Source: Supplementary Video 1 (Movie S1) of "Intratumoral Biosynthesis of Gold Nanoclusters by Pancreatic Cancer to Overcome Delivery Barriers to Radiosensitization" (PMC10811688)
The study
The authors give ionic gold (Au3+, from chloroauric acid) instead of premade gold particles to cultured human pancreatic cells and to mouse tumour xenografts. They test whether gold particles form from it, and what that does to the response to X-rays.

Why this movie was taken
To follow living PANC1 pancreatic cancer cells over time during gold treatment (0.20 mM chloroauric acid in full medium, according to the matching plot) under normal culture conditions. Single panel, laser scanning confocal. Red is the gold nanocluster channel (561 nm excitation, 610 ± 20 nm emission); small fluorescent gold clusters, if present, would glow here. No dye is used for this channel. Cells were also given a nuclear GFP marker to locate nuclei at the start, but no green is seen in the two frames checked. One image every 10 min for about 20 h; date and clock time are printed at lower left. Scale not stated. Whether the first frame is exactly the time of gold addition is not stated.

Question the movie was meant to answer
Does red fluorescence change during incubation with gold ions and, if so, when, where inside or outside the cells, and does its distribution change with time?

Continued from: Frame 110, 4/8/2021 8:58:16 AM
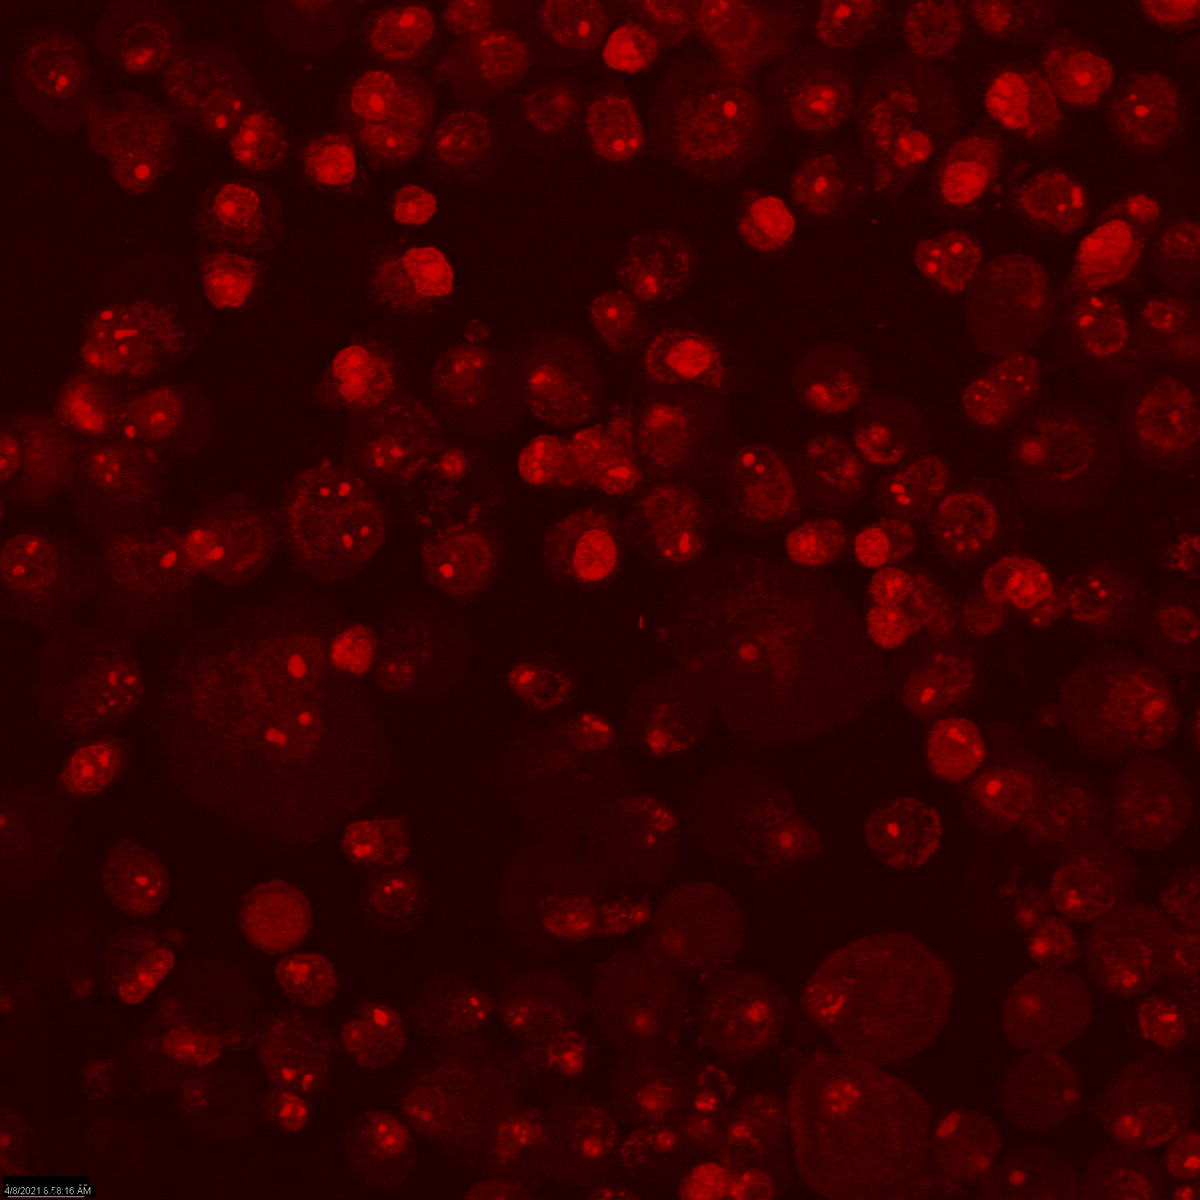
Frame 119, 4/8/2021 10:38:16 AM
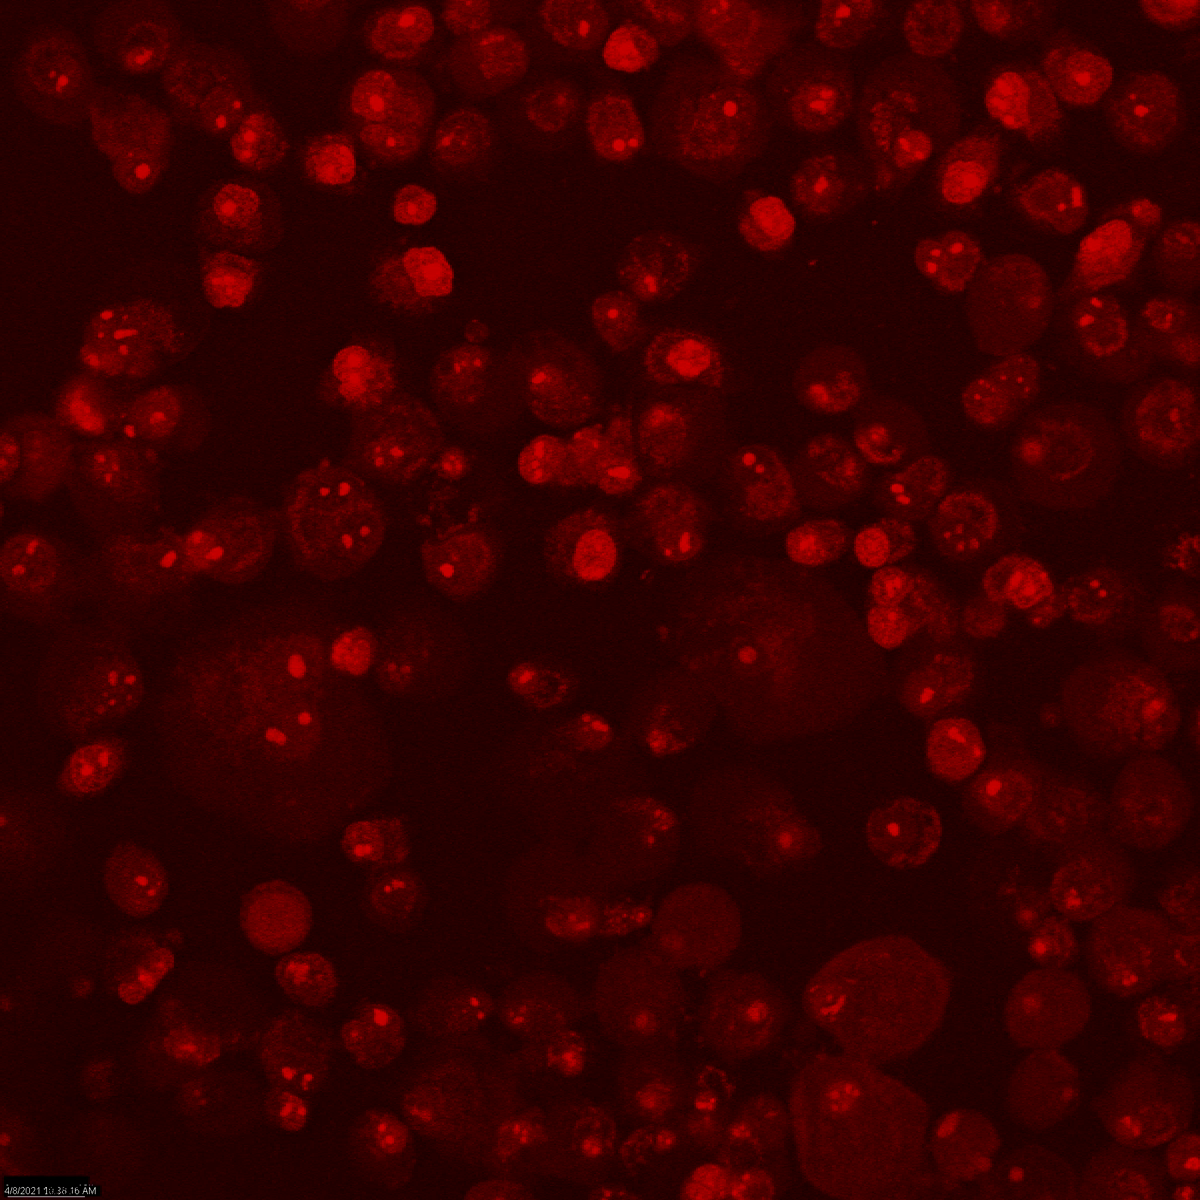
The PANC1 cells have come close to a steady state: over the last ninety minutes the nucleus-like bodies gain only a few percent, while the pale outer compartments still add about a tenth. The medium also creeps up, and is now clearly brighter than in the first hours though still below the cells. The small gain in the discs, including the smooth pair toward the lower right, fits the last accessible thiols on dilute cytoplasmic protein binding gold, though slight focus drift or stray light could contribute. This is a short interval, so it cannot show that the reaction has ended.

The large discs keep their outlines or draw in marginally, so swelling is not continuing. A small loose particle beside the central disc moves and turns from one frame to the next while neighbouring cells and their foci stay put, so the stillness belongs to the cells, not to the surrounding fluid. That fits proteins crosslinked by gold in dead or arrested cells, but needs a viability marker. After nearly twenty hours, the signal remains mainly cell-associated, brightest in probable nuclei and nucleoli; in other mammalian cells, gold formed from ionic gold also localises to nuclei [PMC9284136]. Without visible GFP, that assignment is still inferred here.

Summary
PANC1 cells accumulate gold-consistent fluorescence, probably because ionic gold enters them, binds protein thiols and is reduced into small clusters; the chemistry is known from other systems, not shown here. At 2:48 PM they are nearly dark. By 2:58 some glow diffusely with brighter foci, and new cells keep lighting up through the evening, until by about 6 PM most are lit. The foci keep their number and spacing, which favours nucleoli inside nuclei over moving vesicles. Average signal rises fastest in the first forty minutes and again around 7 to 8 PM, then slows without reaching a clear plateau. A few smooth cells toward the lower right, some very large, stay darker than the medium for hours, then fill one after another, the two largest at about 9:30 and 10:30 PM and the last around 1:30 AM. Overnight the diffuse glow catches up with the foci and pale outer compartments, probably cytoplasm, gain proportionally fastest. Binding sites, thiols or reactive gold may be running low, or clusters may be growing into non-fluorescent particles. Residual movement of cells dies away by about 1:30 AM and no division is seen, consistent with arrest or death, though viability was not measured.

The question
Red fluorescence clearly rises, and the signal is mainly cell-associated: the 2:48 PM frame is almost dark, 3:28 PM shows rounded glows with foci, and 10:58 PM shows many bright cells. Its distribution also changes, from nucleus-like bodies and foci to their diffuse surroundings, then increasingly to outer compartments by 10:28 AM. The medium stays well below the cells but more than doubles between 3:28 PM and the end, much of this after midnight, from extracellular clusters, stray light or an instrument change. The movie answers the question partly: when and broadly where are clear, but delay after gold addition is unknown, nuclei and nucleoli are inferred without visible GFP, and no untreated control excludes stress autofluorescence. The brightest foci approach the display limit, so their late levelling cannot be read as saturation. Fluorescence alone does not prove gold clusters.

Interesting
First, the dark cells switch from excluding the medium to glowing throughout, each over roughly one to two hours and hours apart from its neighbours. The largest may widen by about a tenth on filling and later draw in again. Failure of the membrane barrier is my leading reading, with exhaustion of protective thiols as the alternative; I am confident of the switch but not of the cause. An impermeant dye, a glutathione reporter and transmitted light recorded together would separate them.

Second, the foci stay fixed for hours, then lose contrast as the surrounding body fills. This also holds in foci below the display limit. Nucleoli may bind gold early, with gold holding proteins in place; earlier work reports that ionic gold can fix cells [PMC7483505]. Nucleolar dispersal is an alternative. I am moderately confident. Fibrillarin or nucleolin labelling, photobleaching recovery and elemental mapping by electron microscopy would test this.

Third, cells light up hours apart, and one round cell toward the lower left shifts by about its own width before 7:30 PM, fills evenly without foci, then stays put. Glutathione reserve, membrane permeability or cell-cycle stage could explain the stagger. Glutathione depletion, an early permeability dye and a cell-cycle reporter would test these. The round cell may be dead or arrested in mitosis, which DNA staining could distinguish.

